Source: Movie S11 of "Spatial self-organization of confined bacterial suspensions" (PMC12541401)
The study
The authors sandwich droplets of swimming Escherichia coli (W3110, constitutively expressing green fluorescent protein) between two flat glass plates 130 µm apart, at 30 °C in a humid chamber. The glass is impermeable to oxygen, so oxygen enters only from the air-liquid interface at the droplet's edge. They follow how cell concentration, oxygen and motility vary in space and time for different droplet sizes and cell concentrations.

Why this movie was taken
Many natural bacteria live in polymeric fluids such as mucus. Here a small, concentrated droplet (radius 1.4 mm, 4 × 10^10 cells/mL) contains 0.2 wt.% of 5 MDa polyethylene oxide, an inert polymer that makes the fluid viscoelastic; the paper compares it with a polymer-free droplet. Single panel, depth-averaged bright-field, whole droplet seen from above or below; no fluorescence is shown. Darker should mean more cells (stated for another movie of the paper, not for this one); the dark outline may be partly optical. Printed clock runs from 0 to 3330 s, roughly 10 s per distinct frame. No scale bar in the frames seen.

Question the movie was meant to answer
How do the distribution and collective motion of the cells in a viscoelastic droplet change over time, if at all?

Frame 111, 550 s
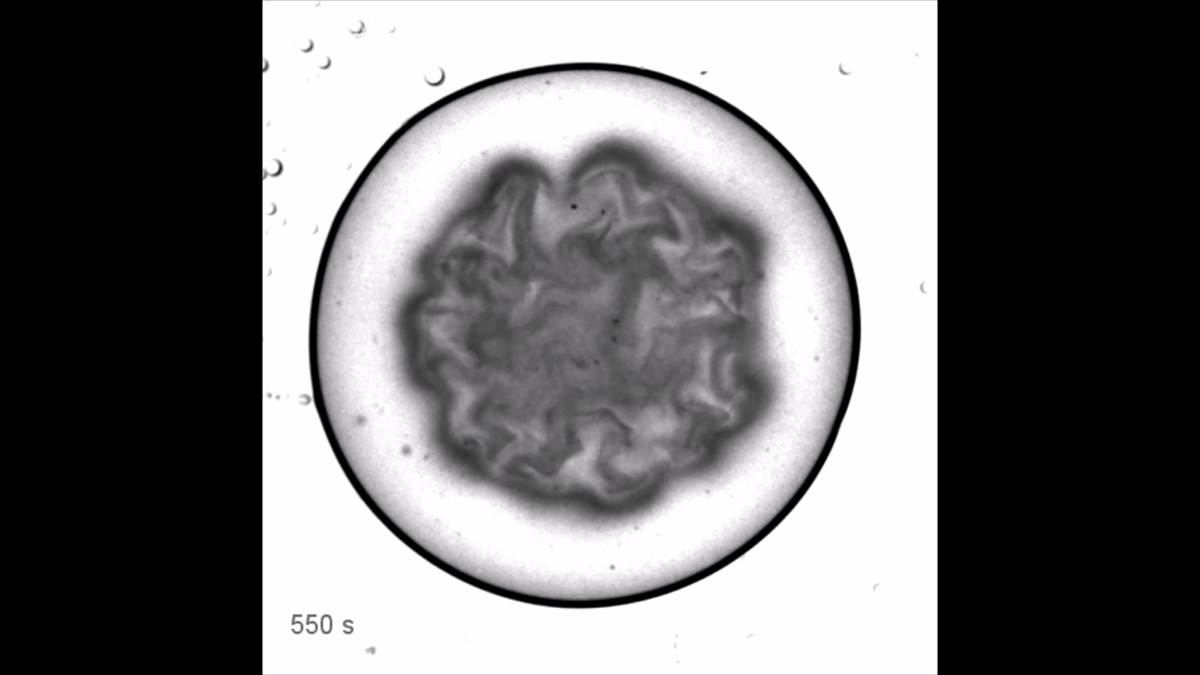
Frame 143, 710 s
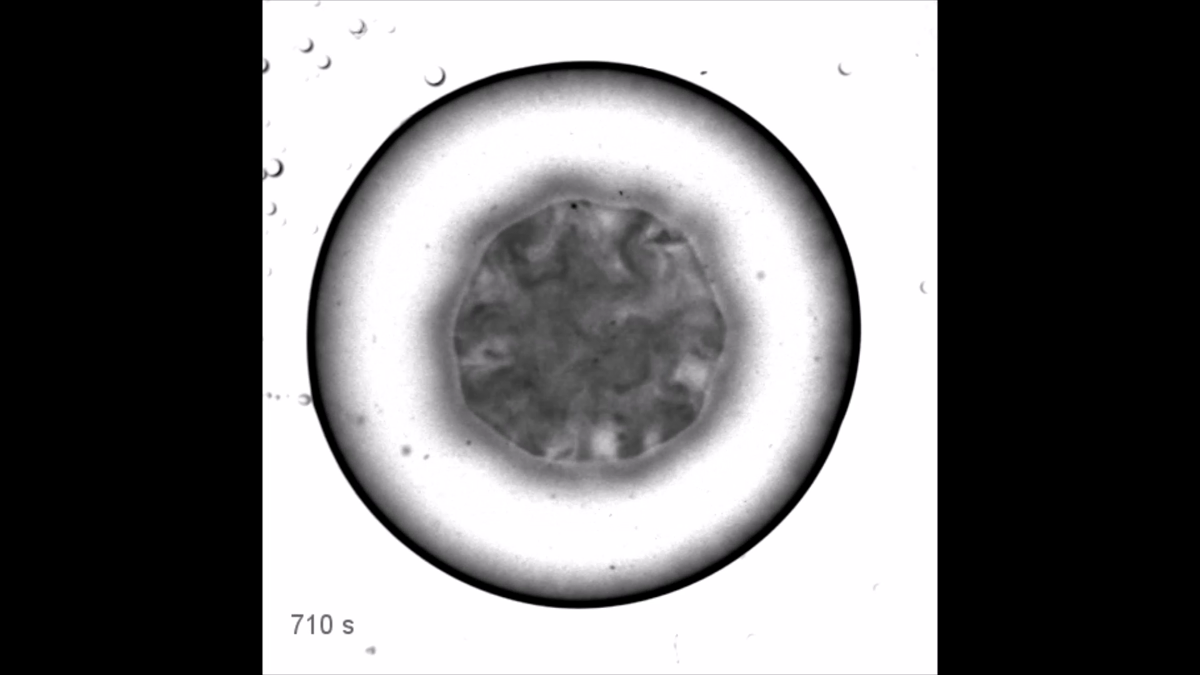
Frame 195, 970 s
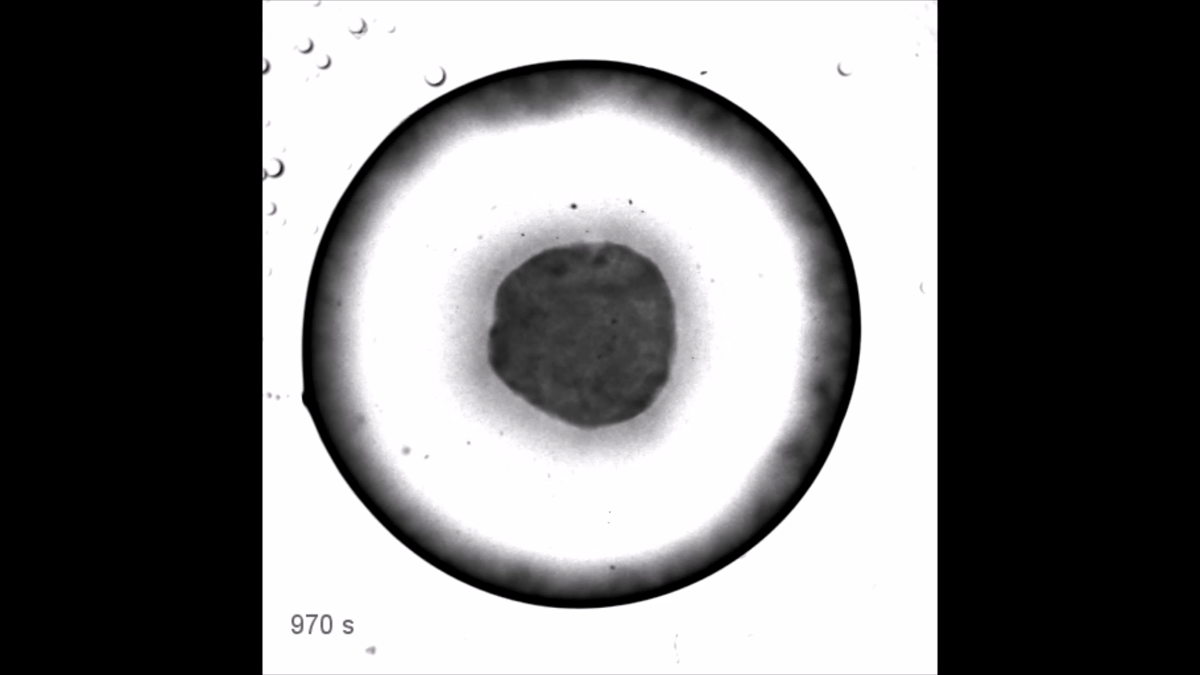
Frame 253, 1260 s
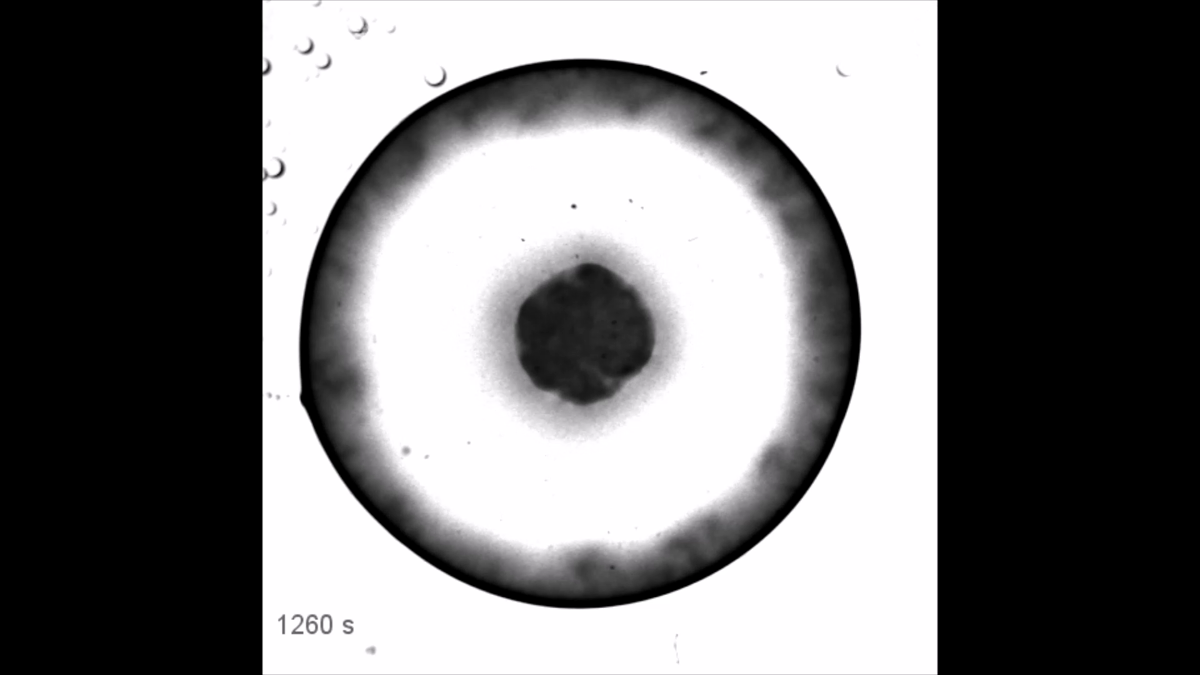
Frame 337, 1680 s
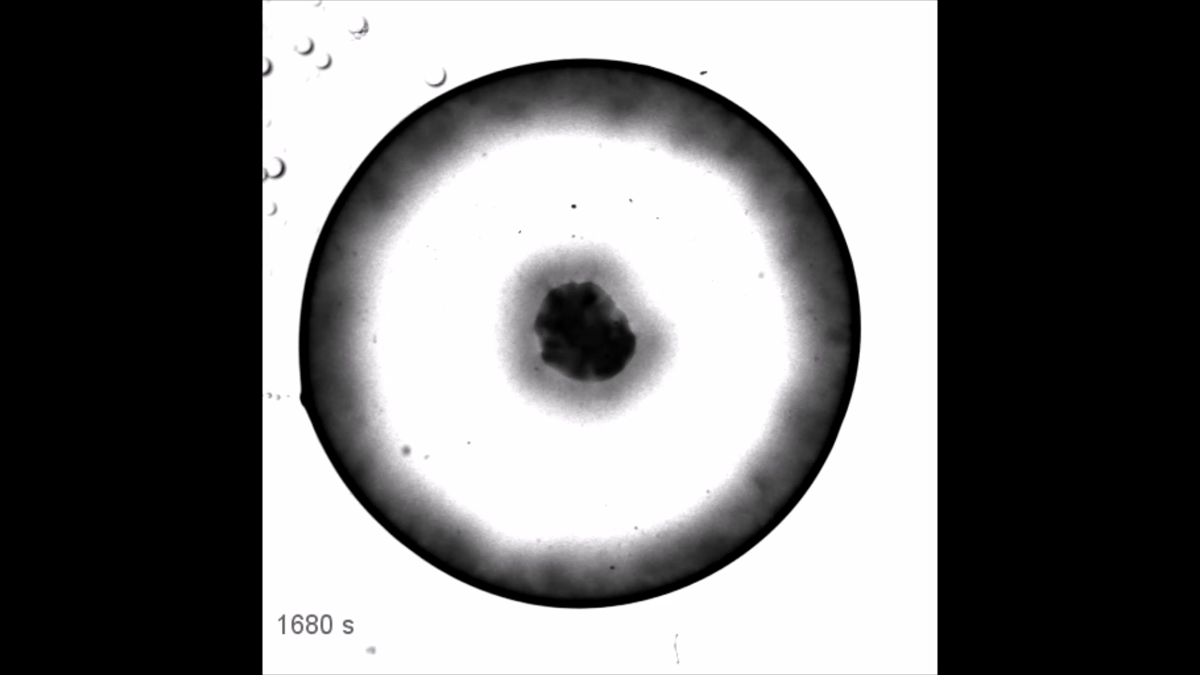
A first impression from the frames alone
Two swimmer populations sit at opposite ends of the droplet with a nearly empty zone between them for over 2700 s. Seen: from about 550 s to the end, a collar at the edge and a swimmer band or cloud around the centre coexist, separated by a near-white zone several hundred micrometres wide. Established: undirected E. coli swimmers usually have effective diffusivities of hundreds of square micrometres per second in water, so they would blur such a gap within roughly tens of minutes. Inference: something probably maintains the gap. Candidates are two preferred oxygen levels, two phenotypes, fast transit through well-oxygenated fluid with slowing at both ends, or an attractant near the core. The notes say a study simulation gives a collar and shrinking centre, so part of this may follow from one population; near-saturated brightness may hide sparse traffic.

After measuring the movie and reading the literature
Pale ring between droplet edge and centre
In one polymer-laced droplet, E. coli gather at the air edge and leave a pale, cell-poor ring around a shrinking oxygen-starved centre, a pattern the paper already shows and explains by one population losing cells to both places.

When E. coli are sealed in a flat droplet, oxygen reaches them only from the rim. Cells in the middle exhaust it and stop swimming. In the one polymer droplet filmed, this leads to a dark collar at the air edge, a shrinking dark centre, and a pale ring between them. The first reader asked what keeps the ring open, since wandering swimmers should fill it.

What was not tested comes first: no cell was followed across the ring, oxygen was not mapped in this droplet, and the movie clips the ring to white, so its cell density is unknown.

The ring itself is there. It spans 71% of 72 directions at 550 s and all of them at each time tested from 700 to 3330 s. Its median width rises from 140 to about 600 µm, dips to 420 µm as the core vanishes, and ends at 574 µm. The centre is not one band of swimmers: a dark core with a halo gives way after about 2900 s to a fading cloud.

Two kinds of cell are not needed. In the authors' one-population simulations, swimmers go outward towards oxygen or stop in the airless core, leaving a gap (2 of 2 movies). My run of their equations agrees, with 1-6% of the starting density left. Removing aerotaxis left the suspension uniform, but a uniform start had to, so that is no test of refilling. From 1260 to 3330 s the centre lost about 810 units of darkness and the collar gained about 900, which suggests transfer; shorter intervals balance poorly.

In polymer-free S4 a shallower ring appears and the droplet ends almost uniform; in S2 a pale ring surrounds the lasting core, by eye, without a thick collar. Polymer thus goes with a deeper, longer gap in this one comparison.

All this is printed. Fig. 4 shows the gap, the text describes the depletion and Methods call parts of the Fig. 4 annulus completely devoid of cells, and the SI names both sinks.

A quantitative mismatch remains. In Movie S10 the core is gone by about 13 minutes with a thin rim; in reality the core lasts about 47 minutes and the collar is about a third of the radius. My own run lost its core later than S10, and raising diffusivity alone made the gap too shallow and the core too persistent. The mismatch rests on one droplet. Tracking cells across the ring at higher bit depth would settle the traffic.

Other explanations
1. Display clipping makes the gap look empty: true for 'empty', false for the gap, whose flanks grade on both sides and move. About 3% as whole cause.
2. Two phenotypes or two preferred oxygen levels: not needed. The centre is largely lost while the collar gains, but the balance is rough and no cell was followed, so not excluded. About 4%.
3. Attractant from the core: the buffer has no metabolised nutrient and the paper assumes no lysis, with total count changing <1% before and after core loss (the droplet used is not specified). However, the late cloud narrows from 236 to 153 um as it fades, which plain outward spreading does not predict; outward drainage of its flanks, residual slow cells or weak attraction could all do it. About 3%.
4. Fast transit with slowing at both ends: overlaps the main account at the core. Not properly tested, because the model's flux lacks speed-driven drift. About 5% as main cause.
5. Polymer crowding, entanglement or flow thickening the collar: polymer-free S4 lacks the thick collar, so polymer modifies the pattern in this one comparison; mechanism untested. This adds to the main explanation.

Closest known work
Nearest is the source, PMC12541401 (opened): same droplet, same gap, same explanation; nothing of the stated finding is left as new beyond the width curve and timing.
PMC5516866 (opened, passages): B. subtilis always moves to the highest available oxygen with roughly exponential accumulation, strongest response at micromolar oxygen. Same sorting toward oxygen; differs in imposed gradients, species, no anoxic core, no polymer.
PMC10503537 (opened, passages): mucus viscoelasticity enhances collective motion in oxygenated free-standing films; no core or gap in the passages read.
PMC6525433 (abstract opening only): modelled aerotactic band in Azospirillum.
PMC6877613 (abstract opening only): E. coli chemotaxis at high density.

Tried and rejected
Pattern correlation between frames to separate swimming from stopped cells by radius: uninformative at 10 s spacing. Repeated frames: none. Integrated optical density as cell count: rough only, as both ends clip and sub-intervals do not balance. Zero-aerotaxis model run: trivial for a uniform start, so not counted as evidence. My model used a higher, softer motility threshold than Table S2 (about 11 nM rather than 1 nM) and the SI K_chi of 0.7 uM (main text prints 7 uM), so timings are indicative. S2 was judged by eye only. Searches found no other droplet with this gap.

